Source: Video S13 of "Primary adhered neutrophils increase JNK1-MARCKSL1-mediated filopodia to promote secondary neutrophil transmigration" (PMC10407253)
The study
The authors perfuse human neutrophils over inflamed monolayers of human umbilical vein endothelial cells (HUVECs) and test which endothelial kinase signals affect neutrophil adhesion, crawling and crossing.

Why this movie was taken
It is one condition of an inhibitor comparison. HUVECs were treated overnight with TNFα to mimic inflammation, then for 30 min with the p38 inhibitor SB203580 (10 µM). Primary human neutrophils are perfused at 0.8 dyne/cm² and are added at the start of the video. Single greyscale transmitted-light widefield panel, 10x objective; no fluorescent marker is shown. The printed clock runs from 00:00 to 15:01 (min:sec), with 86 frames, about 10.6 s apart if evenly spaced. Scale bar 100 µm.

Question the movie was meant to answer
How do neutrophils interact with the treated endothelial monolayer over 15 min of flow, in number and in behaviour?

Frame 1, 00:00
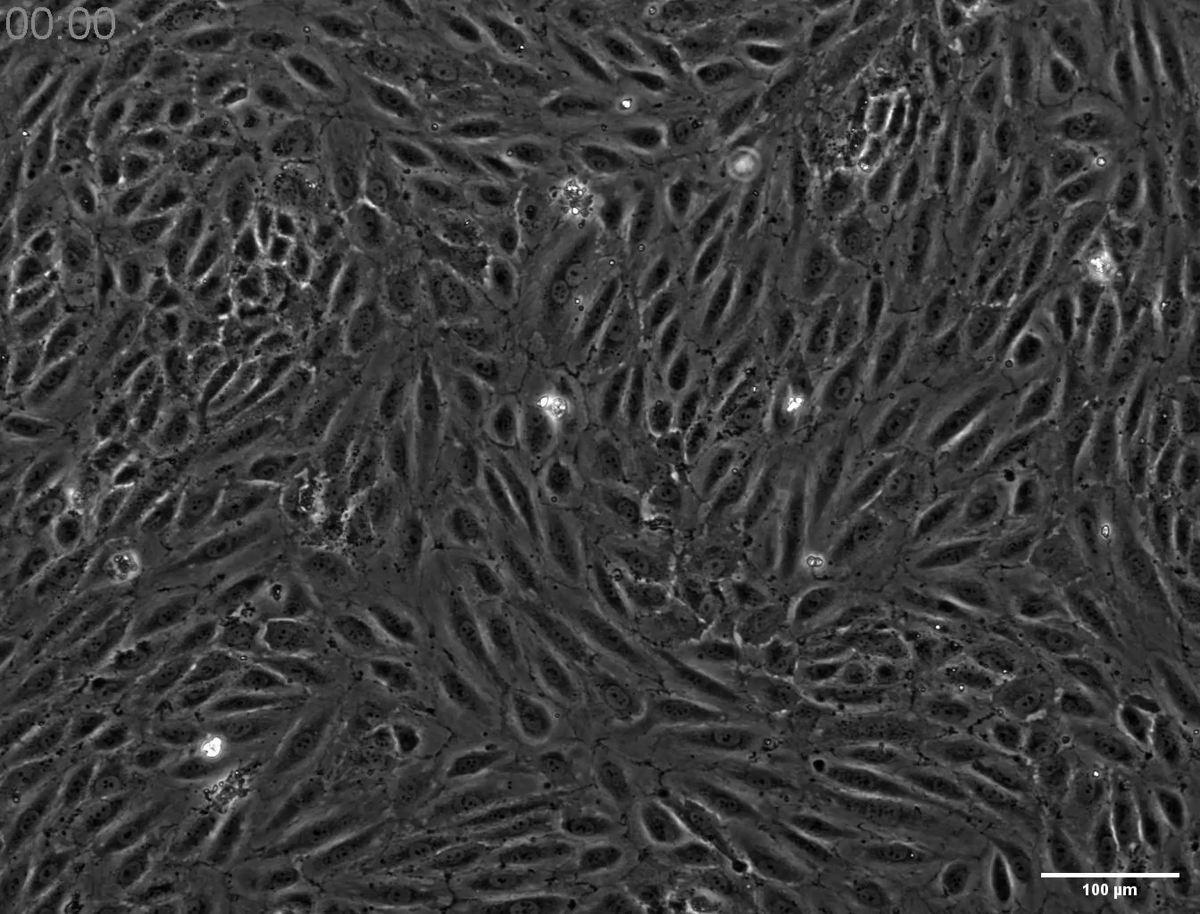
The system is a model of an inflamed vessel wall: a HUVEC monolayer about to meet flowing human neutrophils. TNFα is known to make endothelium display E-selectin, ICAM-1, VCAM-1 and chemokines. Selectins slow passing neutrophils into rolling, chemokines activate their β2 integrins, and integrin binding to ICAM-1 then supports arrest, crawling and crossing, mostly at cell junctions. In lung microvascular endothelium the p38-MK2 pathway supports TNFα-induced ICAM-1 and IL-8 expression (PMC4877999), and in other microvascular endothelium p38 helps lymphocytes cross, though less than JNK in cerebral cells (PMC5421301). If this is the SB203580 condition, the inhibitor came after overnight TNFα, so adhesion molecules should already be present, and the test bears more on acute signalling and the cell surface than on their initial induction.

At time zero the endothelium is essentially confluent, with nuclei and nucleoli visible and many cell borders traceable. Many cells are spindle-shaped, as TNFα commonly makes them, and they lie in swirling local groups with no shared axis, so flow has not aligned them. Recruitment has not visibly begun: I see no population of adherent neutrophils. The few bright, irregular clumps are probably dying endothelial cells or debris, while one or two small, round, refractile bodies could be early neutrophils; only movement or shape change will tell. In phase contrast, neutrophils above the monolayer should look bright and turn dark once beneath it.

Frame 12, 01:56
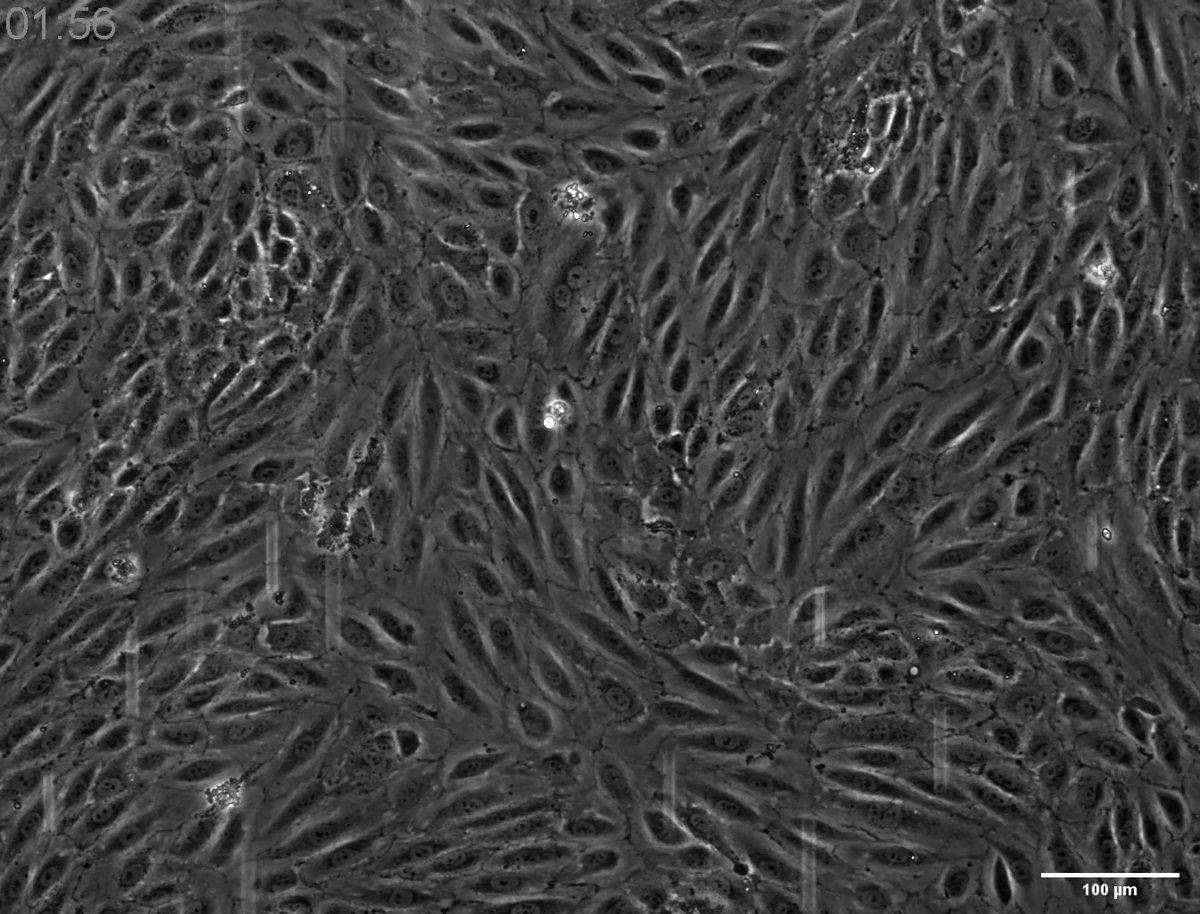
The first neutrophils have reached the endothelium in the flow, and nearly all are still passing over it. At 01:56 many parallel streaks, mostly about 40-100 µm long, cross the HUVECs on one shared axis, as expected of cells carried by flow and smeared within one exposure. Selectin-mediated rolling, typically a few µm/s, would leave cells nearly sharp, so these cells are probably not yet braked.

Binding has begun only as rare events. A bright round body about 8 µm wide, the size of a neutrophil, clung to the lower-right HUVECs from 00:42, crept about 13 µm along the flow axis and was gone by 01:35. Another settled on a debris-like clump near the centre by 01:46 and is still there at 01:56, shifted around its edge. Both are round, so weak or selectin-type bonds are likelier than spreading on β2 integrins.

Starting flow probably also cleared loose material: two bright clumps detached by 00:31, while others held on, and most of the early round bodies drifted away. One smaller round body in the lower-right part of the monolayer has held its place since about 01:03, but its identity is unclear. The endothelium stays confluent and does not reorient, so any inhibitor effect on recruitment cannot be judged yet.

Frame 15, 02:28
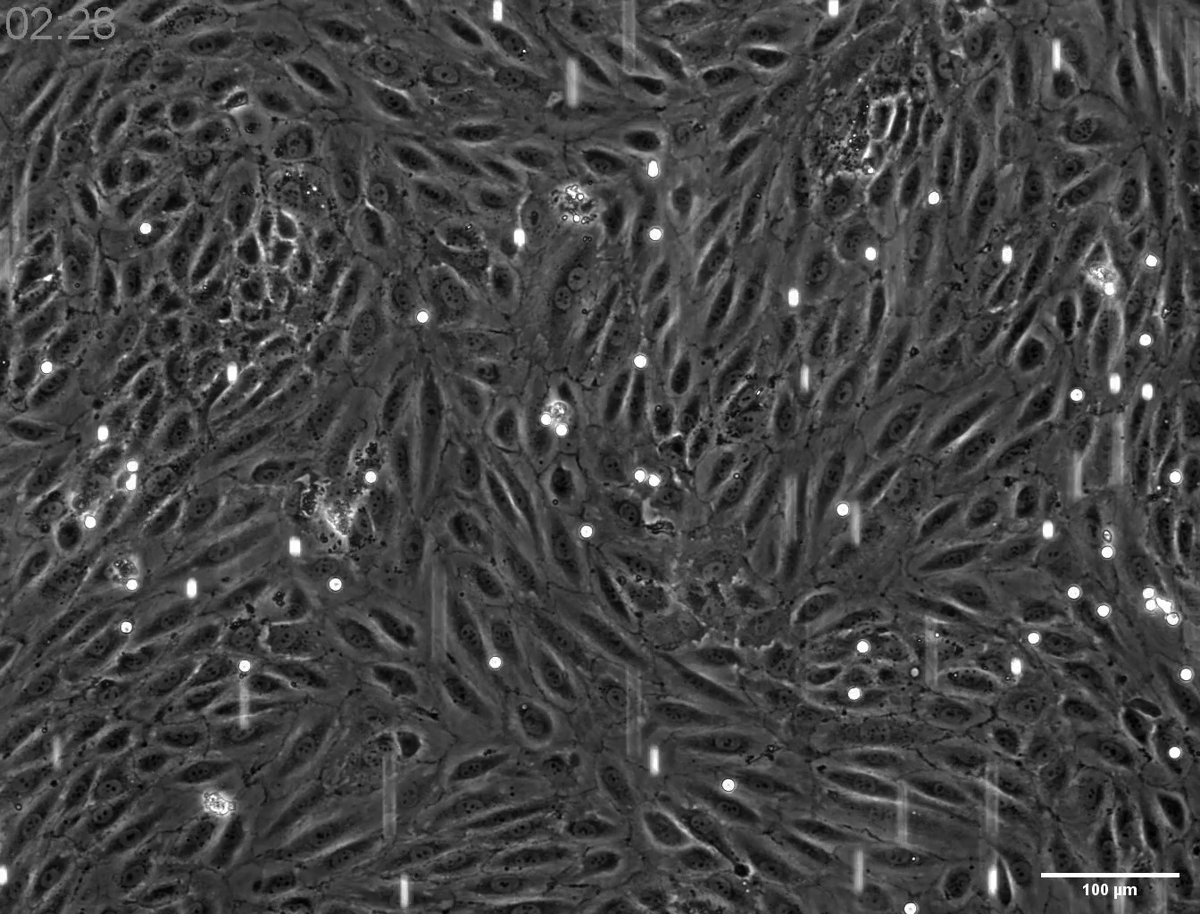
The main neutrophil bolus has now arrived, and the endothelium is starting to brake it. Sharp, round, phase-bright cells about 8 µm wide increase from a couple at 02:07 to several dozen by 02:28. Short streaks appear beside the long, faint ones, so the cells range from fast passage to near-standstill, as expected when selectin bonds, probably E-selectin here, form and break under shear.

Few of these cells can be matched to the same spot 10 s later, so most are probably rolling or briefly tethered; sampling is too sparse to measure their speed. One irregular pair near the right edge does hold its place from 02:17, and two more neutrophils join it, perhaps by tethering to cells already bound. Nearly all stay round and bright above the HUVECs, with no clear crawling or crossing yet.

The unidentified stationary body is smaller and dimmer than these cells, so it is probably not a neutrophil. Initial capture is clearly possible here, but any p38 effect needs a control.

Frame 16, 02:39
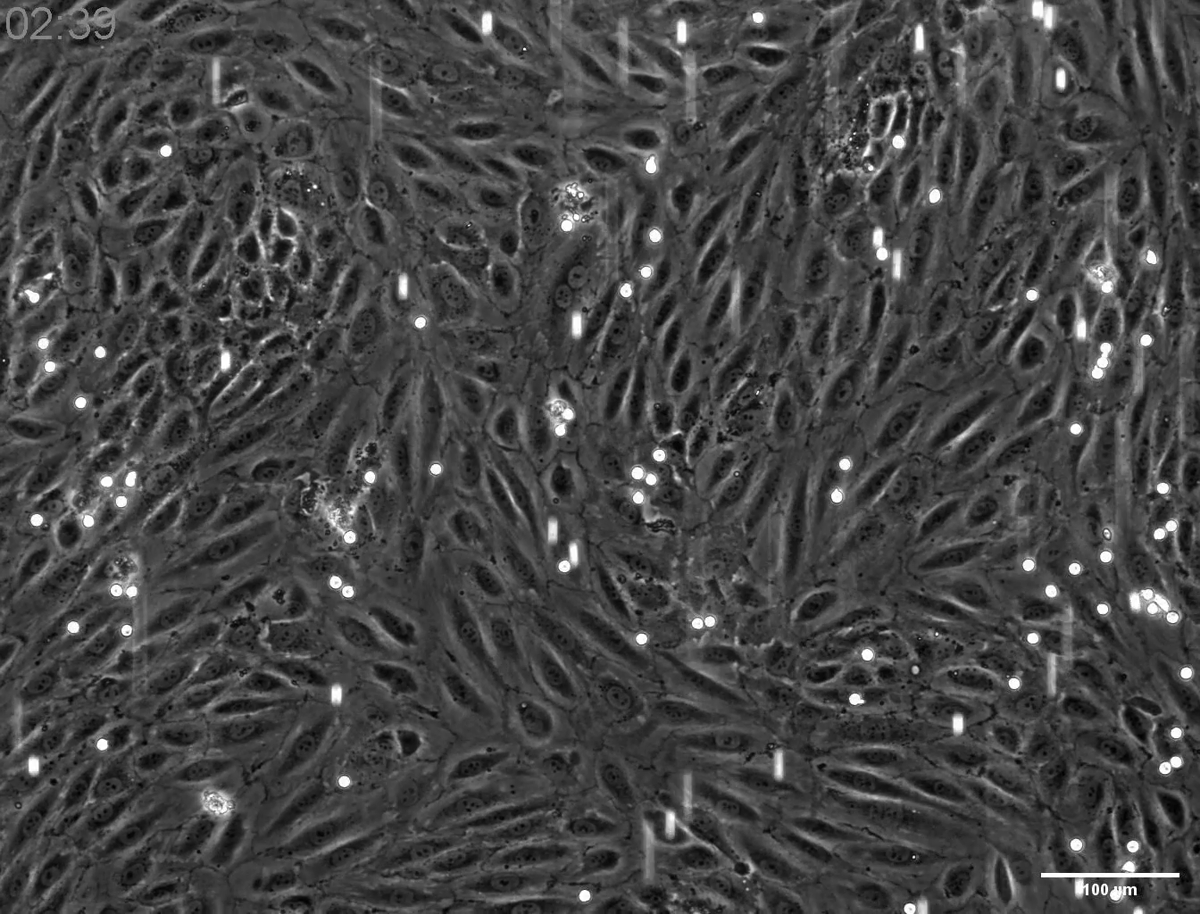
Part of the neutrophil population has now moved from transient tethering to arrest. In the earlier interval few cells could be matched, but roughly 20-25 now sit within a few µm of their 02:28 positions, many of them toward the right and left edges. Holding for about 10 s under shear suggests that chemokine signals have engaged β2 integrins on ICAM-1, although very slow selectin rolling remains possible.

Capture is also continuing: sharp round cells rise to roughly 75, while about 40 cells present at 02:28 have gone from their spots and short streaks persist, so rolling or release goes on alongside arrest. Newcomers often settle in twos to fours, including a row of three roughly along the flow. This fits tethering to bound neighbours or unusually adhesive endothelial patches.

A few held cells look pear-shaped or pointed, probably the first polarisation. Most stay round and bright above the HUVECs, and none has clearly crossed. Early arrest is thus possible in this condition.

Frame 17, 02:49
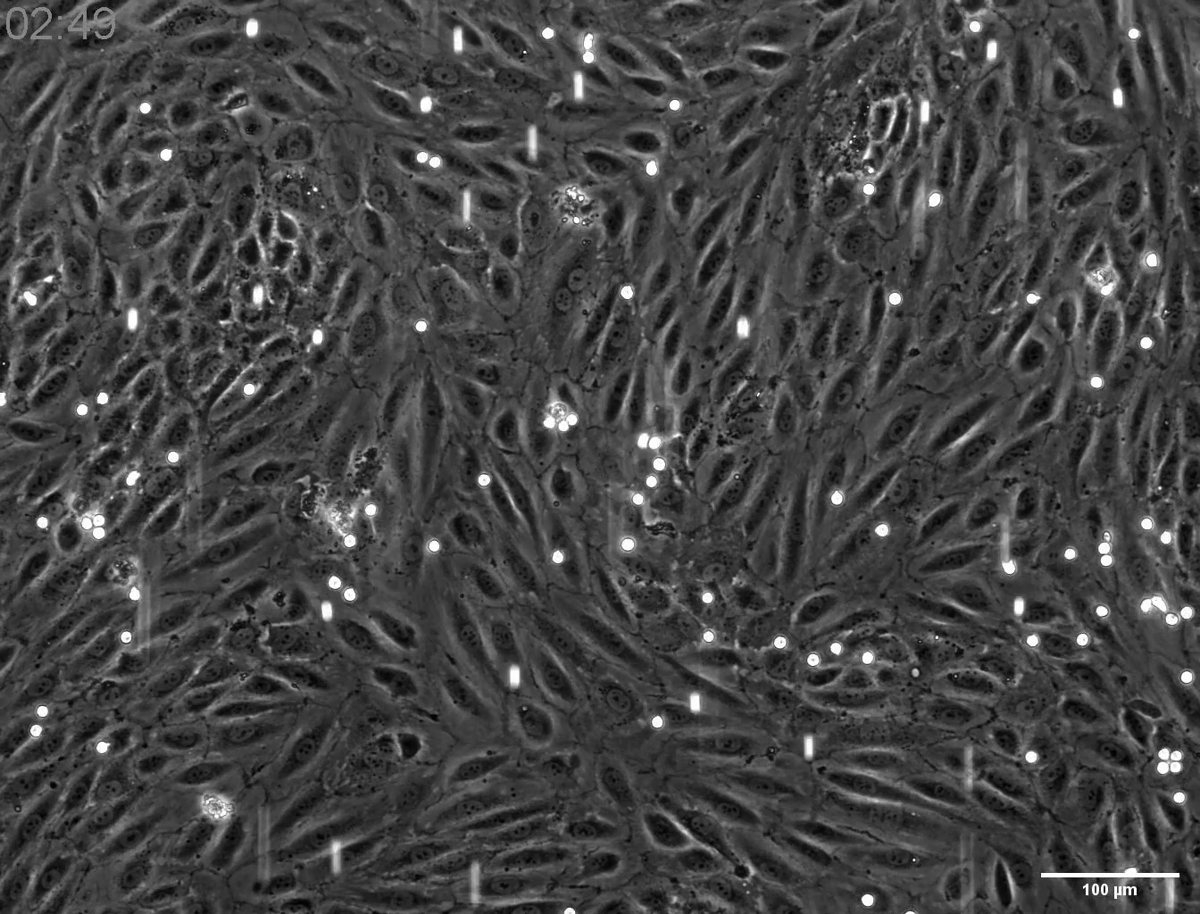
Neutrophil capture continues, but turnover is heavy: sharp round cells rise only to about 85, because nearly as many cells leave their spots as arrive, roughly 65 against 70 in 10 s. About 33 keep their places beside the same HUVECs once a slight drift of the whole field is allowed for. This favours true arrest, presumably β2-integrin binding, over slow rolling for these cells.

Other bonds fail. Two of the row of three near the right edge have left, so that row was mostly transient tethering. Meanwhile a group of four forms near the lower right, and new cells collect beside others in the centre and on the debris-like clumps. Capture by bound neighbours or sticky local surfaces remains plausible. One streak ends in a sharp cell, perhaps a neutrophil caught, or released, within the exposure.

A held cell right of centre now has a pointed projection, probably early polarisation. Most remain round and phase-bright, so none has clearly crossed.

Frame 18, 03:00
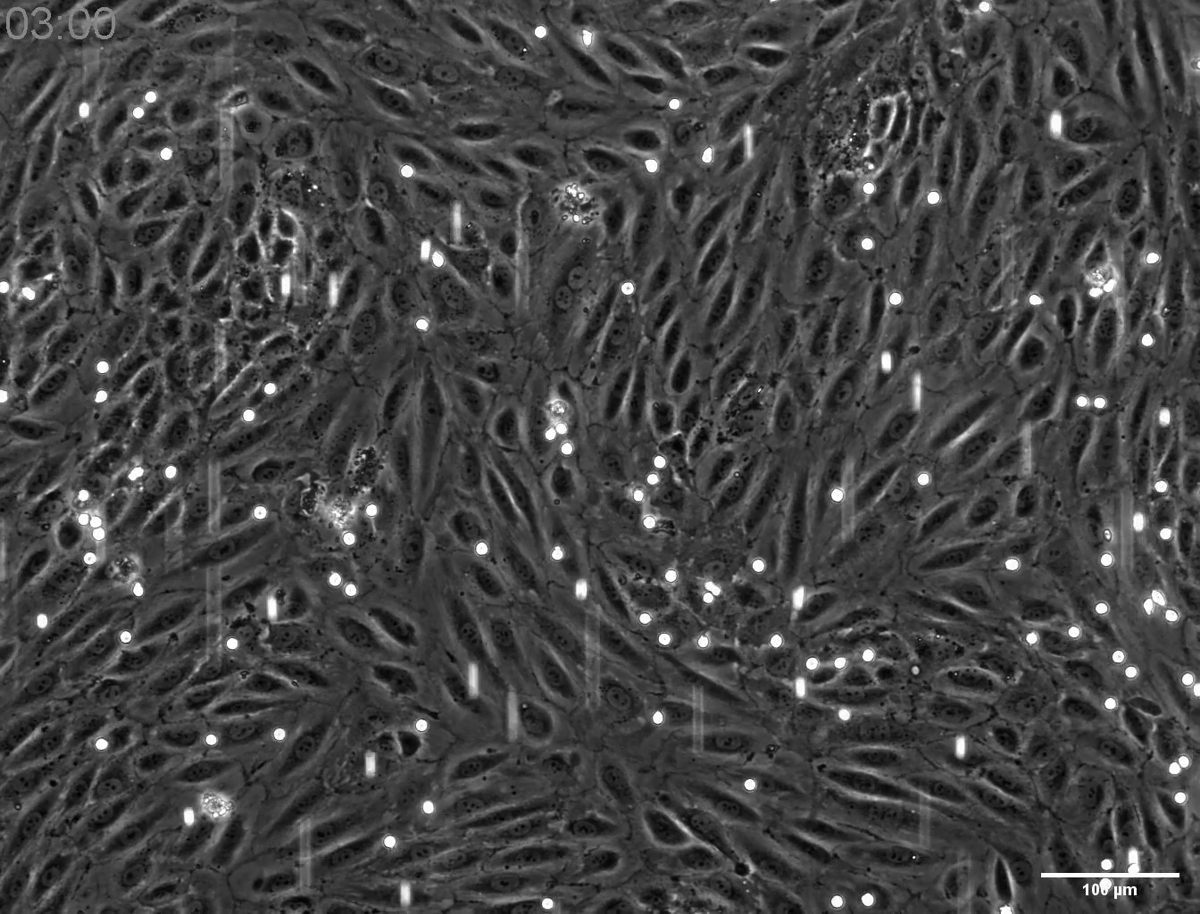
Arrest is now outpacing release, so the adherent neutrophil population keeps growing: sharp round cells reach roughly 100, and nearly 50 keep their places beside the same HUVECs, compared with about 33 in the previous interval. This supports a rising share of firm bonds, presumably β2 integrins on ICAM-1, while selectins keep delivering new cells; short streaks show others still passing or only partly braked.

Weak bonds still fail. The lower-right group of four loses about two members, the upper pair in the central cluster disappears, and several isolated cells leave. Newcomers collect just below that cluster, among granular, irregular HUVECs, perhaps because that surface is stickier or because held cells slow others.

A few held neutrophils are slightly lobed, including one below the central debris-like clump with a small bud, so polarisation is probably beginning. I see no clear crawling, and no cells turning dark to indicate crossing.

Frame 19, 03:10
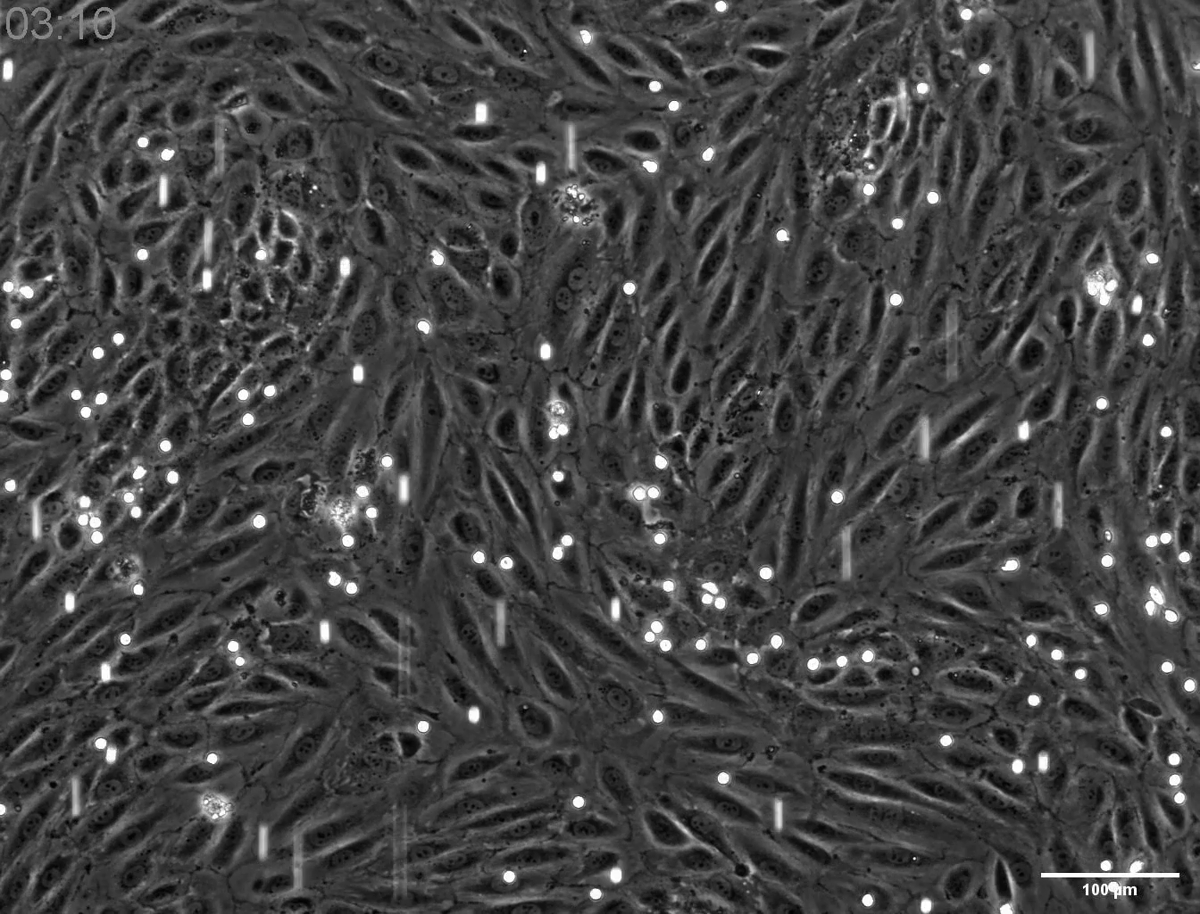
Capture is still outpacing release, and some arrested neutrophils have begun to change shape. Sharp round cells reach roughly 125, and a little over 60 keep their places beside the same HUVECs, so firm bonds, presumably β2 integrins on ICAM-1, are accumulating. The left side gains most: new cells settle just upstream and downstream of a held group of four, which stays intact, and others join held cells nearby, in keeping with capture by bound neighbours or locally sticky endothelium.

Binding strength remains mixed. Many isolated cells and small groups leave, especially in the lower parts of the monolayer, and short streaks show others still only partly braked. A few apparently matched cells sit about 5 µm farther along the flow axis, suggesting very slow rolling or slipping, although crawling cannot be excluded.

One held neutrophil below the left debris-like clump goes from round to lobed, with a bud, probably as actin-driven polarisation begins. Nearly all cells stay phase-bright, with no clear crossing.

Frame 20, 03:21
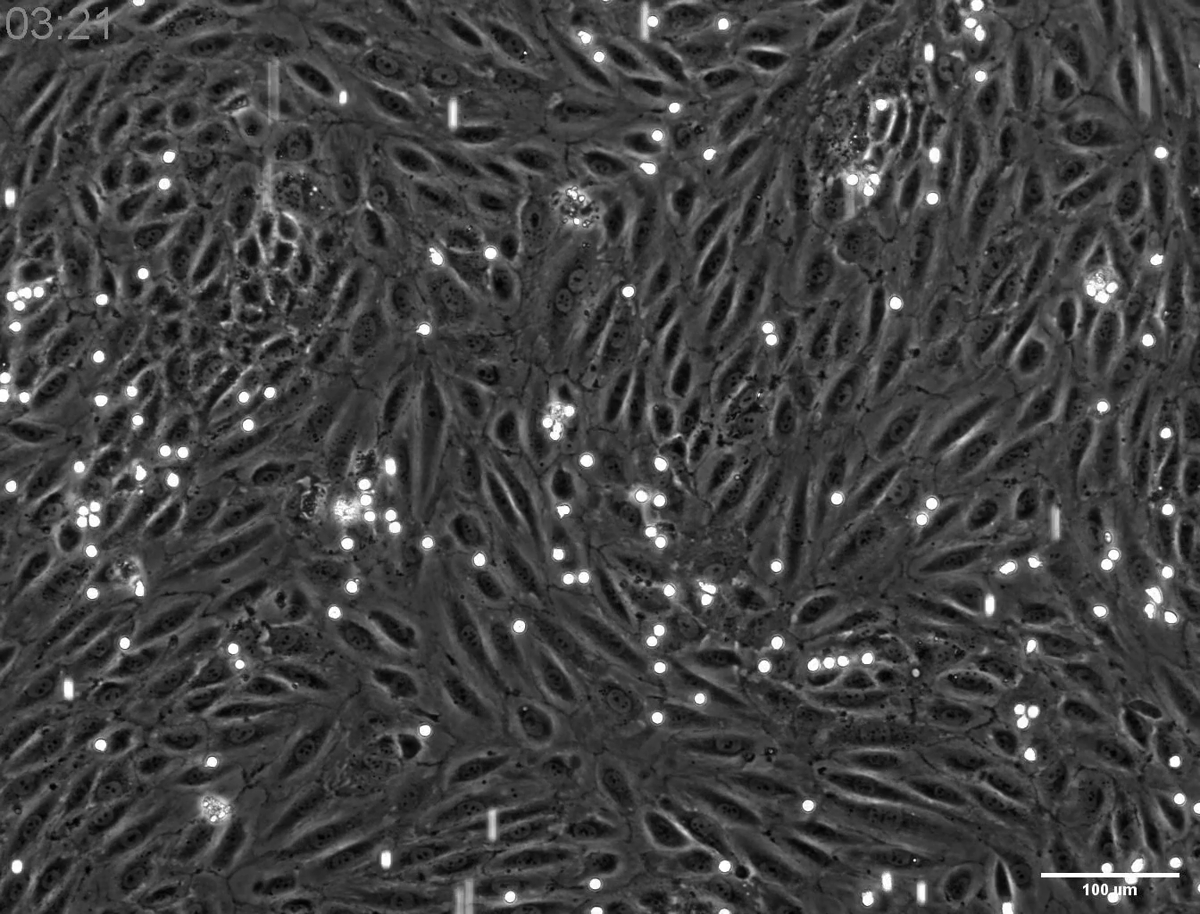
The neutrophil population is still growing, mainly by capture beside cells already held: sharp round cells reach roughly 135, and a little over 70 keep their places, so firm arrest is accumulating. Newcomers join the group at the left edge, the left debris-like clump and the granular HUVECs at upper right. One fills a gap in a held row near the lower centre-right. That row lies across the flow, so tethering to an upstream neighbour alone would not explain it; a locally adhesive endothelial surface might.

Groups outlast their members: the left group of four has apparently exchanged one or two cells, while many of the earlier lower-right cells have gone. Delivery to the surface is undiminished, with about 80 cells at new positions after 10 s, much as in the previous interval.

The lobed neutrophil noted at 03:10 has left its spot, so that shape was not reliable evidence of polarisation after firm arrest. Better evidence is a neutrophil beside a granular HUVEC at lower left, which stayed put and went from round to pear-shaped. No crossing is clear.

